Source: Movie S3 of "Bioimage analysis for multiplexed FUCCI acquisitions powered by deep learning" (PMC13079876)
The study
The authors train networks to segment and classify nuclei in noisy live images of cells carrying the FUCCI cell cycle sensor, track the nuclei, and align each nucleus's FUCCI intensity curve to a reference cycle (dynamic time warping) to estimate its position in the cycle.

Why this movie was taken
It is an example of that estimate in HT1080 human fibrosarcoma cells; no drug treatment is described. Nuclear cyan reports G1, magenta S/G2/M, and both together G1/S; signal is very low just before and after division. The cells also carry actin and alpha-tubulin reporters; actin overlaps spectrally with the cyan channel. One panel. Outlines mark segmented nuclei, the number on each is its estimated cell cycle percentage, and the lines appear to be tracks; what the outline and line colours encode is not stated. The printed clock runs from 0 to 1440 min, about 15 min per frame. A scale bar is drawn without a printed length (10 µm is given for the matching figure).

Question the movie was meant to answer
How do the FUCCI colours and the estimated percentage of each tracked nucleus change over time, and do all cells behave alike?

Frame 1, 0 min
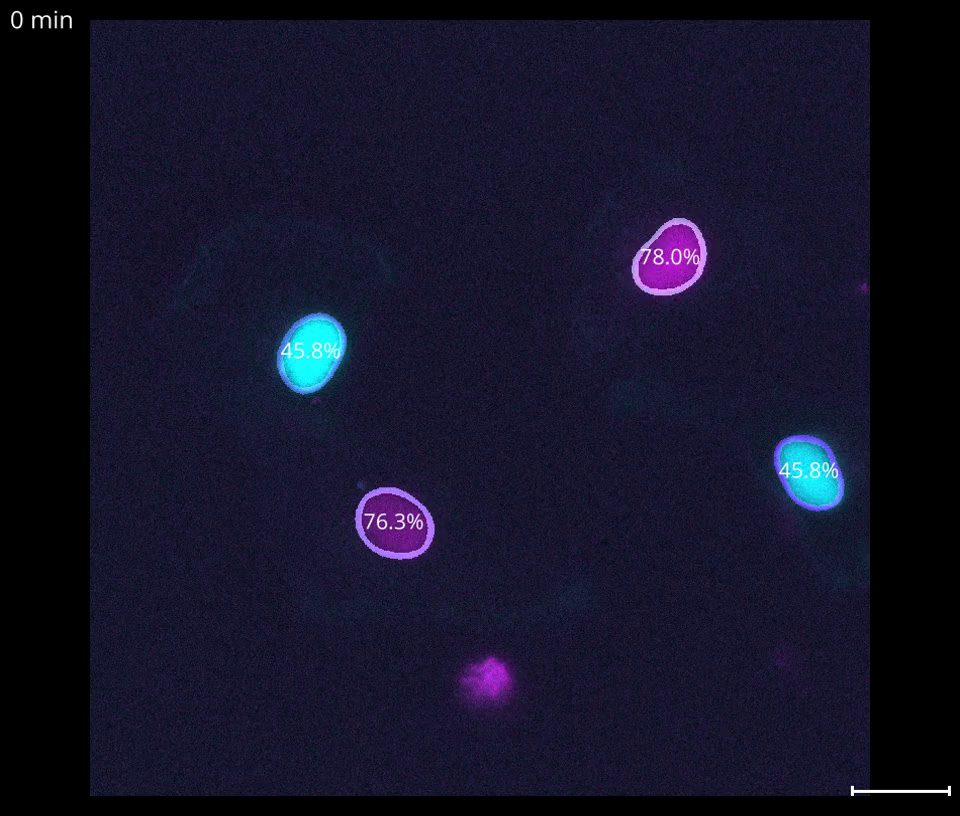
These HT1080 fibrosarcoma cells are cycling out of step with one another: of the four tracked nuclei, two hold only the G1 reporter and two only the S/G2/M reporter. In the usual FUCCI design, the two reporters are fragments of Cdt1 and geminin, and their levels follow two ubiquitin ligases. SCF-Skp2 destroys the Cdt1 fragment once S phase begins, while APC/C removes the geminin fragment from late mitosis through G1. A nucleus should therefore gain the G1 reporter after division, carry both briefly at G1/S, then keep only the S/G2/M reporter until it divides.

Both G1 nuclei are placed at 45.8% although one is clearly brighter, so reporter level alone does not set the estimate, which comes from aligning each nucleus's whole intensity curve. The S/G2/M nuclei, at 76.3% and 78.0%, also differ in brightness, the later one being stronger, as expected if the reporter is still accumulating. All four are smooth, intact interphase nuclei. A blurred, ragged S/G2/M-positive body is left unsegmented; it could be a rounded cell out of focus or a dying one. Faint signal around some nuclei is probably actin bleeding into the G1 channel.

The next 24 h will test whether cells pass through these phases at similar rates.

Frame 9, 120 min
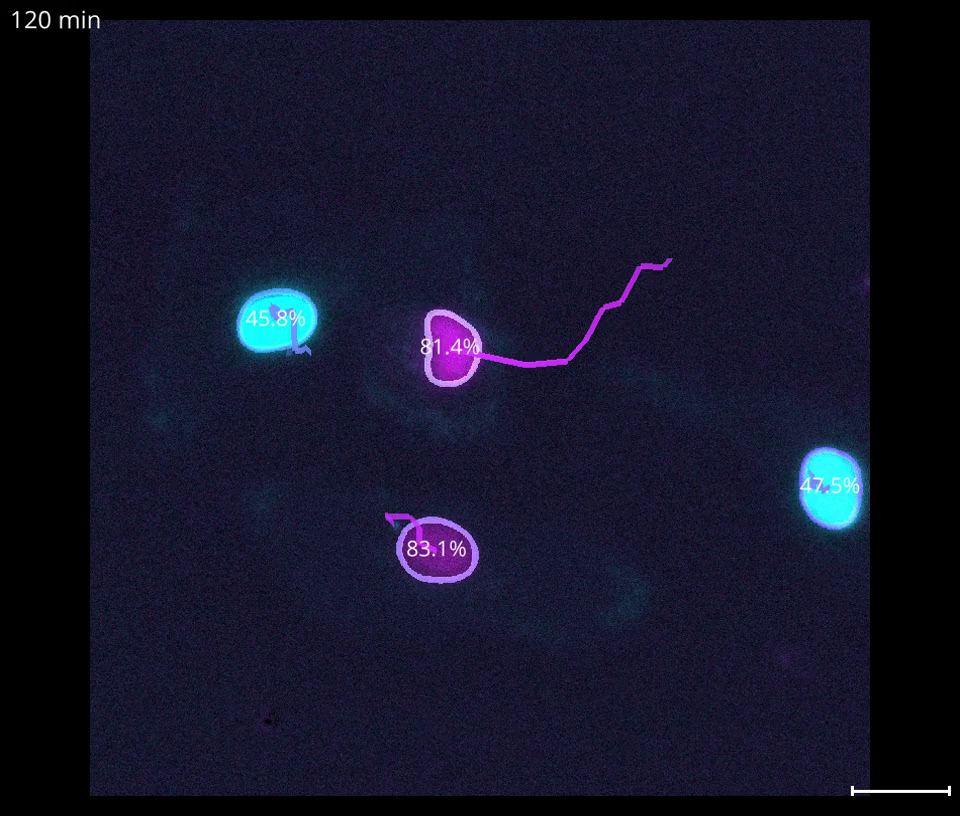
The S/G2/M cells migrate without leaving interphase: the stronger one travels about three nuclear lengths, while the dimmer one moves much less. Ahead of the fast nucleus lies a faint arc, probably actin in a broad lamella bleeding into the G1 channel. Its nucleus goes from a smooth bean to a dented shape, concave toward that front. The cytoskeleton, perhaps around the centrosome, may be pressing on it.

Cycle estimates advance unevenly. The fast cell reaches 81.4% by 30 min and stays there, while the dimmer nucleus climbs from 76.3% to 83.1% and overtakes it. This weakens my earlier link between brightness and cycle position; cells probably differ in reporter expression. The plateau need not mean arrest, since time warping can match several frames to one reference point.

The G1 nucleus nearest the edge brightens to the display ceiling by 30 min, consistent with Cdt1-fragment accumulation. From about 90-105 min it also begins to gain S/G2/M signal beneath that glare, so APC/C is probably switching off. The other G1 nucleus, equally saturated, gains none, which argues against spectral leakage. The edge cell's estimate rises only to 47.5%; the other holds at 45.8%. The ragged body is gone by 15 min, so it probably detached or left focus.

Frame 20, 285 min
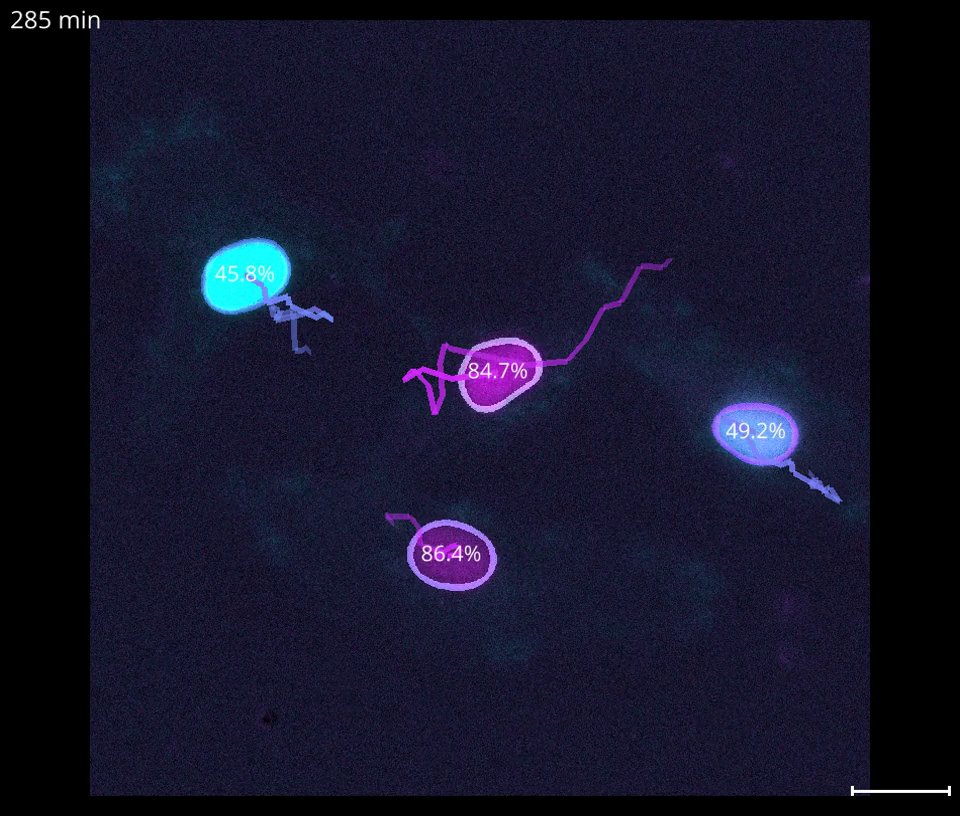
The G1 cell nearest the edge is crossing into S phase. Its S/G2/M reporter has risen steadily since about 100 min, while its Cdt1-based G1 signal stays at or near the display ceiling until about 180 min, then fades; by 285 min the nucleus carries both at similar brightness. This order fits APC/C switching off first, which lets the geminin fragment build up, with SCF-Skp2 then destroying the Cdt1 fragment as replication starts. Saturation could hide an earlier start to the G1 loss, so the true delay between the two may be shorter than it looks. The estimate reached 49.2% by 180 min and has not moved since, so it plateaus while the reporters are visibly changing. The other G1 nucleus remains bright at 45.8% with no S/G2/M signal, and cannot yet be called arrested.

Both S/G2/M cells advance, to 84.7% and 86.4%, without dividing. The fast migrator loses its persistence, turning and then doubling back. At 150 min its nuclear dent faces a probable actin-rich front, and the nucleus then moves that way. This supports the dent marking the leading side, though whether the cytoskeleton pushes there remains a guess.

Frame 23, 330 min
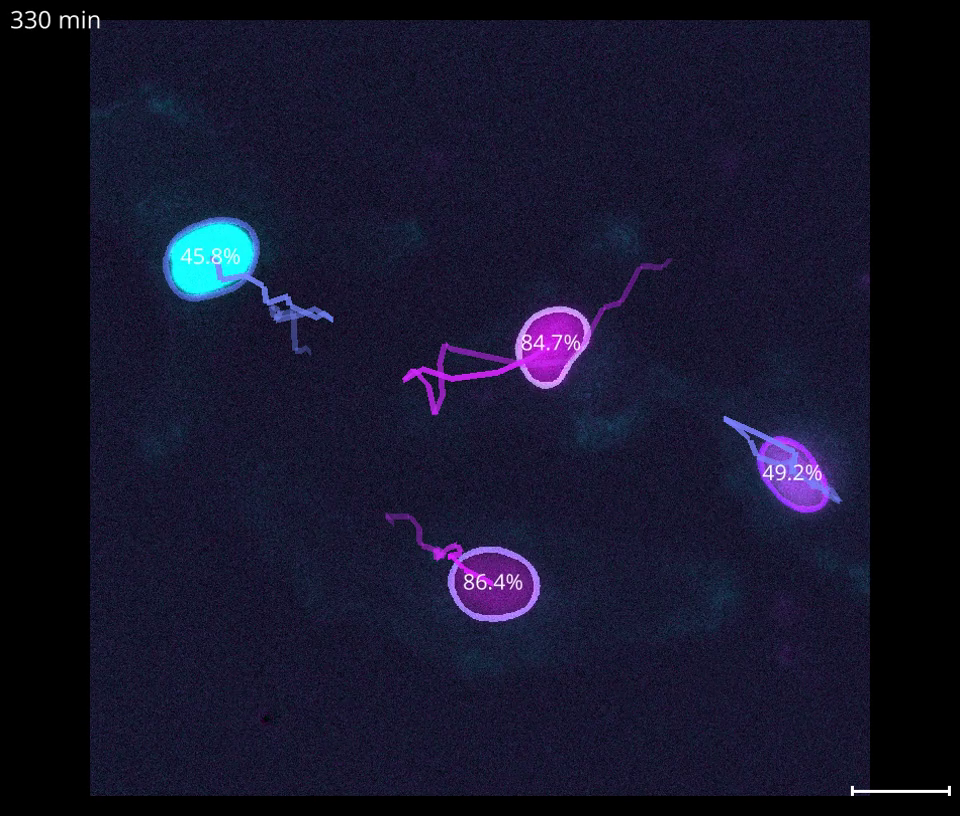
The edge cell is now moving through G1/S into S phase. Its G1 signal drops clearly in each frame until the S/G2/M reporter dominates at 330 min. Such a loss within 45 min and without division points to active destruction of the Cdt1 fragment, presumably by SCF-Skp2 as replication proceeds, though some G1 signal remains. The estimate still reads 49.2%, so the alignment has not registered a change that both reporters show. This nucleus also narrows as the cell reverses and heads back toward the edge.

The other G1 cell holds at 45.8% and moves toward the faint, probably actin-rich arc. Its signal looks saturated, so further Cdt1-fragment accumulation could be hidden.

Both S/G2/M estimates hold, with no sign of mitosis. The fast migrator retraces its path, then pauses after 315 min as its nucleus becomes dented toward another probable actin patch; its next move will test my idea that the dent marks the leading side. The dimmer cell advances about half a nuclear length with no dent, so denting is not required for movement.

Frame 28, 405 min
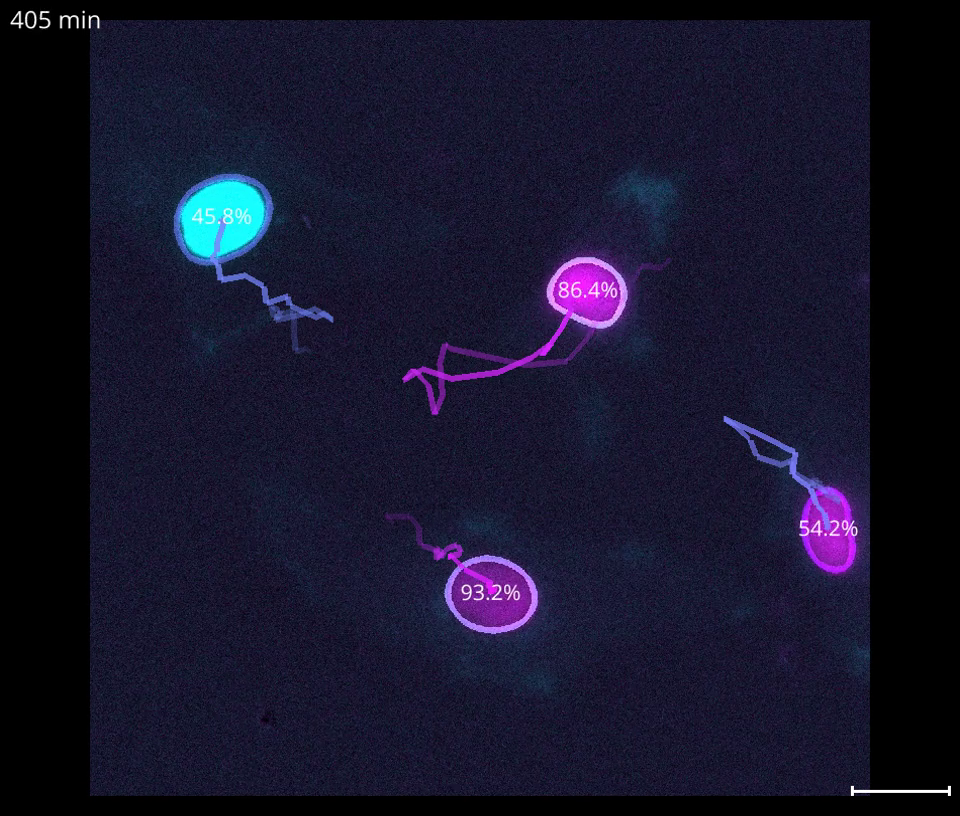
The edge cell has completed G1/S and is now in S phase. Its remaining Cdt1-based G1 signal disappears by about 360 min, and the S/G2/M reporter then brightens, consistent with continued Cdt1-fragment destruction while the geminin fragment accumulates with APC/C off. The estimate leaves 49.2% only after that loss, reaching 54.2%, so it lags the visible switch.

The dimmer S/G2/M cell climbs from 86.4% to 93.2%, at about 1.7% per frame from 360 min. The edge cell later takes the same step, probably one reference frame per movie frame. At that pace the dimmer cell would reach 100% in about an hour, yet its nucleus shows no rounding or condensation.

The fast migrator moves away from its dent, toward another probable actin patch, so the dent does not reliably mark the leading side. Its reporter brightens and its nucleus becomes rounder, still in interphase. The other G1 cell migrates but remains bright at 45.8%.

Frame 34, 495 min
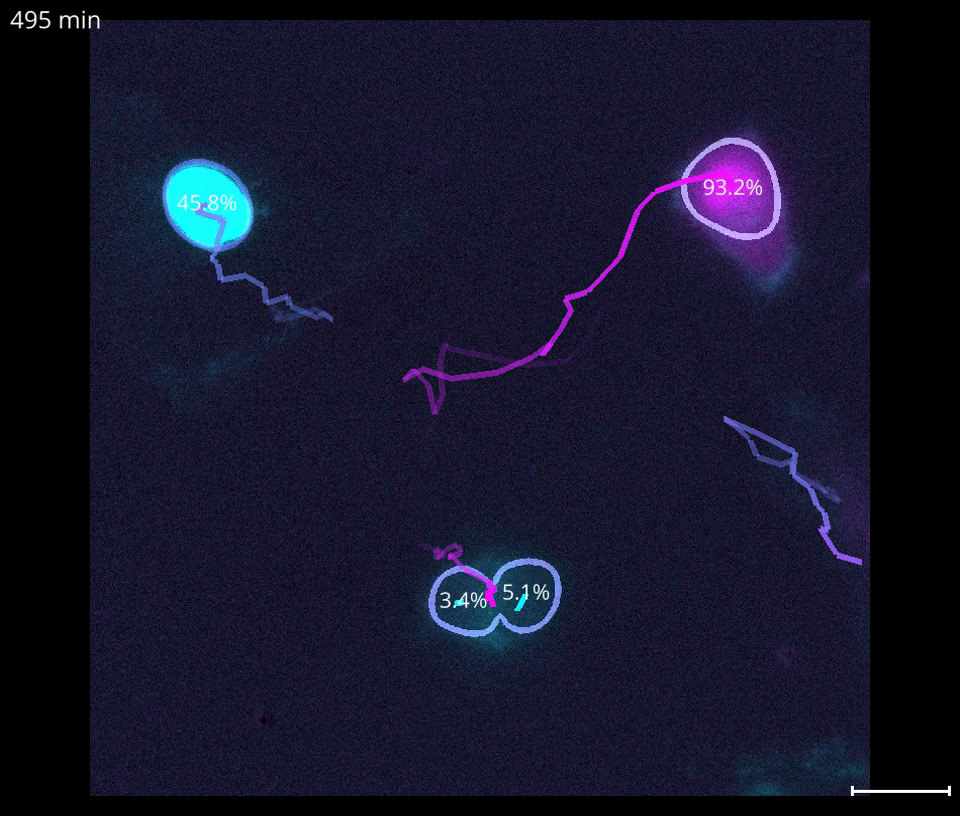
The dimmer S/G2/M cell divides. At 435 min its nucleus still retains the reporter, but by 450 min the signal fills a spread, pointed cell, so the nuclear envelope has probably broken down and freed the geminin fragment. The cell rounds up by 465 min, and by 480 min two touching daughters have replaced it. Breakdown to separation therefore takes 15 to 45 min. The daughters have almost no S/G2/M signal, and the steep loss after 465 min fits APC/C destroying the fragment at mitotic exit, beyond the dilution caused by spreading. Their faint surrounding glow is probably actin. These sisters read 3.4% and 5.1%, a difference that is probably alignment error.

The fast migrator now follows: after holding at 93.2% from 465 min, it abruptly spills reporter into its cytoplasm at 495 min, probably beginning mitosis. The edge cell reaches 62.7% before migrating out of view, so its division will be missed. The other G1 cell stays at 45.8%, so the cells clearly do not progress alike.

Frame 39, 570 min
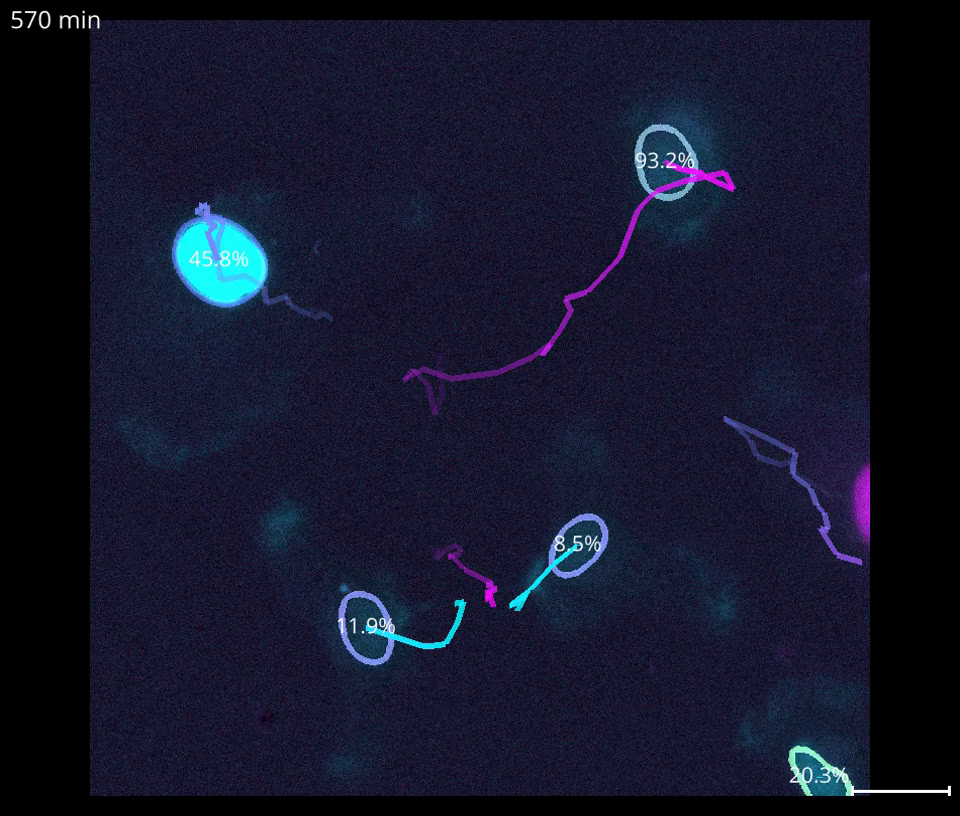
The former fast migrator completes mitosis. It rounds up by 510 min, holds its diffuse S/G2/M reporter through 525 min, then loses it by 540 min. Such steep loss at constant rounding fits APC/C switching on at anaphase. Envelope breakdown to reporter loss takes about 30 to 60 min. Only one small, dark nucleus is outlined afterwards; it is daughter-sized, so its sister was probably missed, though failed cytokinesis cannot be excluded. Its 93.2% therefore no longer matches its state, probably because it inherited the mother's track.

The first sisters respread and crawl apart as their nuclei lengthen, with actin-rich patches around them. They stay nearly dark: the geminin fragment is presumably still being degraded and the Cdt1 fragment has not yet visibly accumulated. They reach 11.9% and 8.5%, taking turns to lead.

The bright G1 cell reverses toward its actin-rich arc, still at 45.8%. An S/G2/M-positive nucleus re-enters where the edge cell left, probably that cell, so its division may yet be seen. A dim newcomer enters at 20.3%.

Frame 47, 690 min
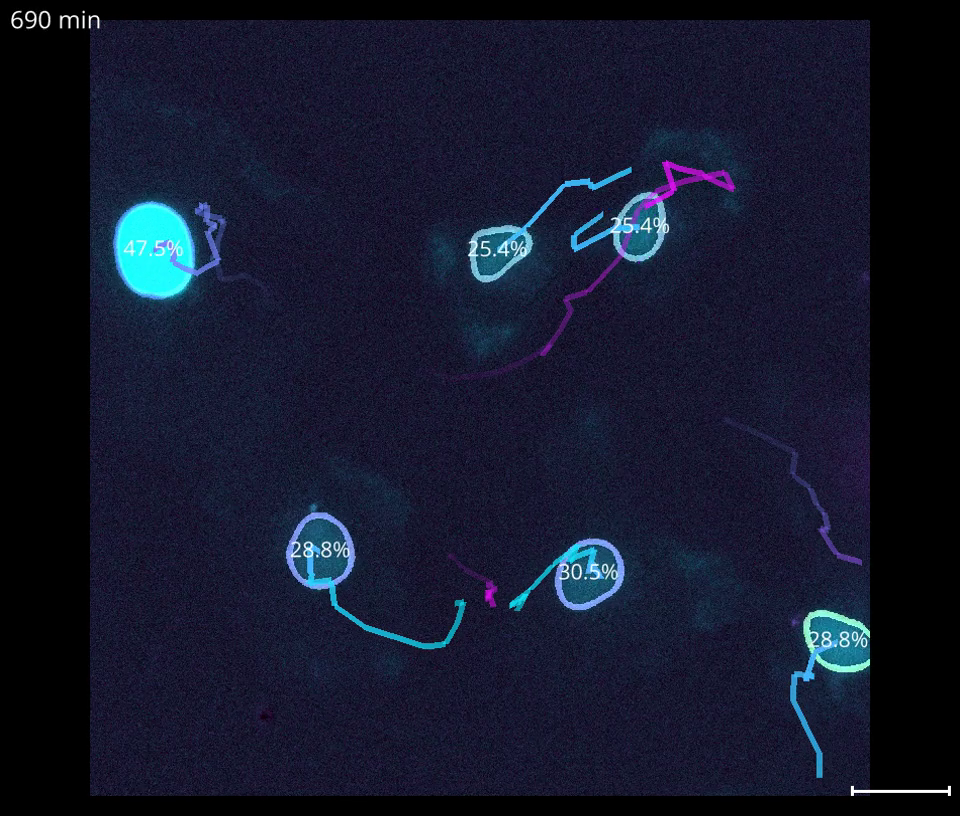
The daughters of both divisions are entering G1. In the first sisters, nuclei that were nearly dark now carry a faint, even signal and have grown rounder and larger. This fits the Cdt1 fragment accumulating as nuclei re-expand after mitosis; the fill matches the nuclear outline, which argues against actin bleed-through alone. Their estimates then jump about 10%, at 645 min in one sister and by 660 min in the other, reaching 30.5% and 28.8%.

The second mother did complete cytokinesis: two adjacent nuclei are outlined by 615 min and later crawl apart, so I can drop failed division. These younger sisters are already at least as G1-bright as the older pair. They start at 20.3% and 23.7% yet reach only 25.4%, so the alignment apparently compresses their early G1. The newcomer's faint signal and 28.8% also suggest G1.

The bright G1 cell finally reaches 47.5% at 645 min while migrating to the edge. Beneath its saturated G1 signal, the S/G2/M channel has crept just above its earlier level since about 645 min, perhaps the first geminin fragment surviving as APC/C activity falls; it is still very faint. The S/G2/M nucleus at the opposite edge leaves view again.

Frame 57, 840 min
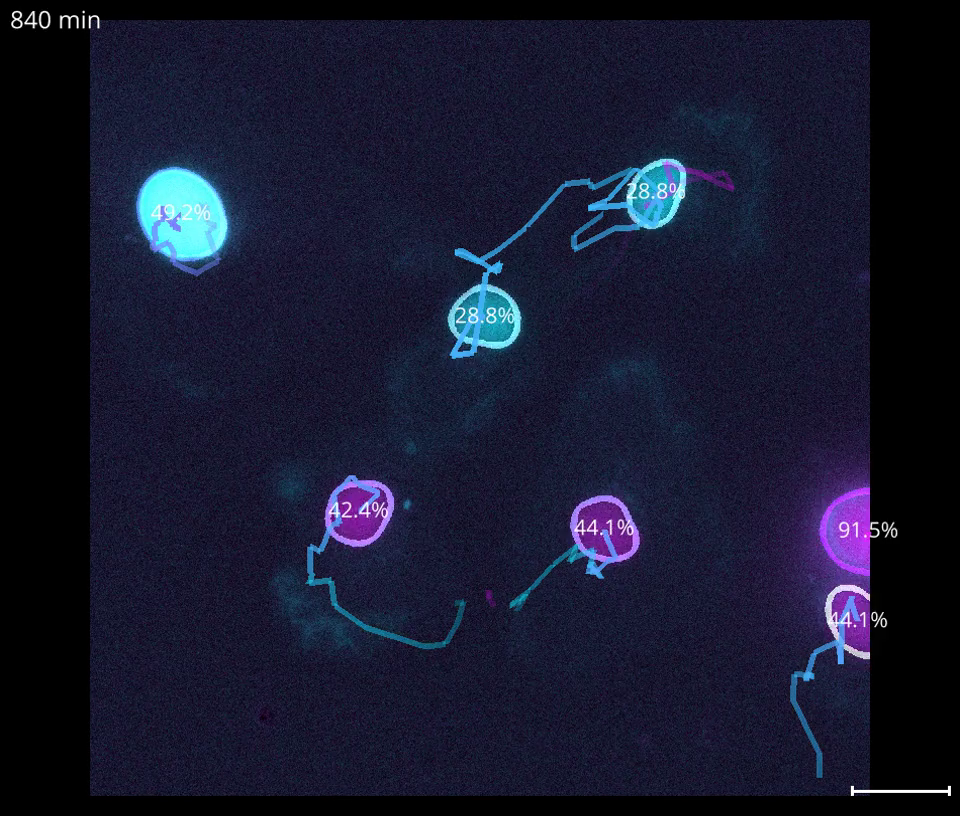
The first sisters leave G1 almost together, about 4 to 5 h after separating. Their weak G1 signal gives way to mixed signal by 735-765 min, and by 780-795 min the S/G2/M reporter dominates and keeps brightening. This fits APC/C switching off and the Cdt1 fragment being destroyed as S phase begins. The newcomer switches over the same interval. Such close timing between sisters suggests an inherited mitogen or CDK2 state; in other cell lines, high CDK2 activity after mitosis permits short G1s.

The bright G1 cell is also entering G1/S, though its glare hides this by eye. Its S/G2/M reporter climbs steadily from about 690 min and now equals that of the first sisters, so APC/C has probably been off for over two hours. The light around the nucleus gains S/G2/M but no G1 signal, so leakage from a brightening G1 reporter is unlikely. Unlike the sisters it has not cleared its Cdt1 fragment, yet its 49.2% ranks above their 42.4% and 44.1%, so the percentage does not reliably order cells by visible phase.

The second sisters behave differently: about 5 h after dividing, their G1 signal is still rising with no S/G2/M reporter, at 28.8%. A strongly S/G2/M-positive nucleus returns at 91.5%, probably the former edge cell. Its halo could be out-of-focus light, so mitosis is unproven.

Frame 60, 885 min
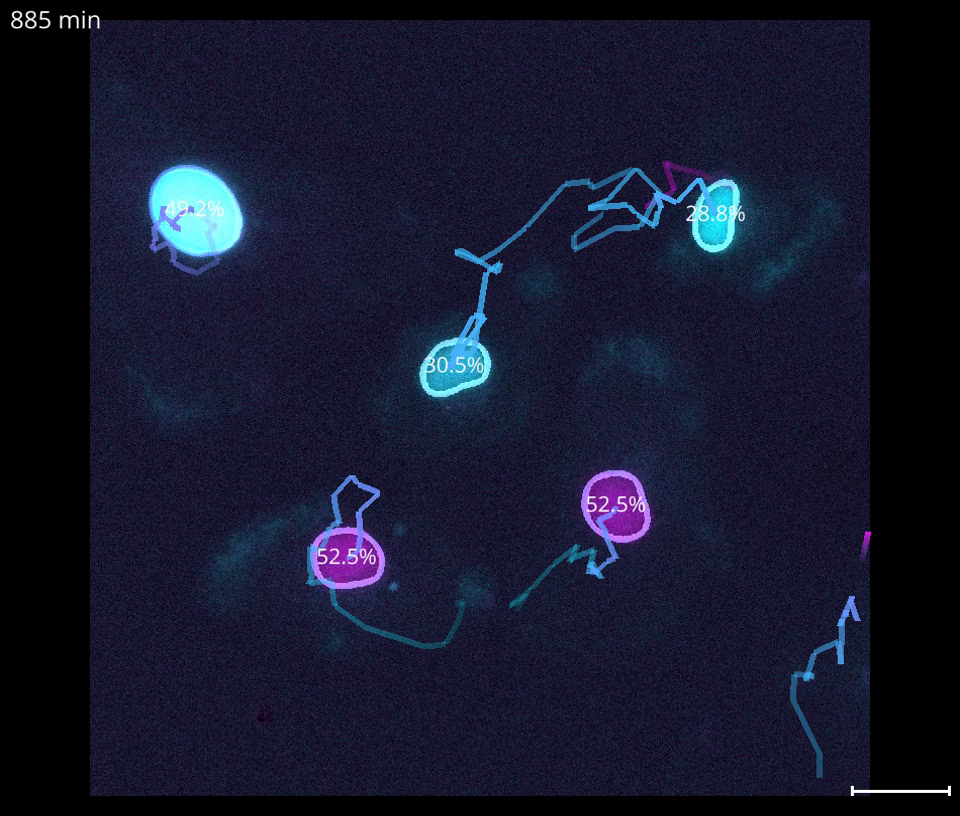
The first sisters move further into S phase in lockstep. Both carry only the S/G2/M reporter, as expected with APC/C off and the Cdt1 fragment destroyed. Their estimates converge at 49.2% by 855 min, then advance together to 52.5%. That jump of 5-7% in one frame is probably the alignment catching up with a switch the reporters had already shown.

The second sisters stay mainly G1-positive nearly 6 h after their mother divided, already longer than the first sisters took, with estimates of 28.8% and 30.5%. By 885 min the inner one shows its first faint S/G2/M signal. The outer one brightens as its nucleus narrows, so compression may be concentrating the Cdt1 fragment as well as new synthesis adding to it. The inner one moves into its probable actin-rich area, leaving a faint patch behind, perhaps a retracting tail.

The bright G1 cell still looks G1-saturated at 49.2%, but its S/G2/M reporter keeps climbing and matches that of the first sisters. It is therefore double-positive, in a G1/S state, rather than waiting in G1. The newcomer and the strongly S/G2/M-positive cell leave view, so the latter's division remains unseen.

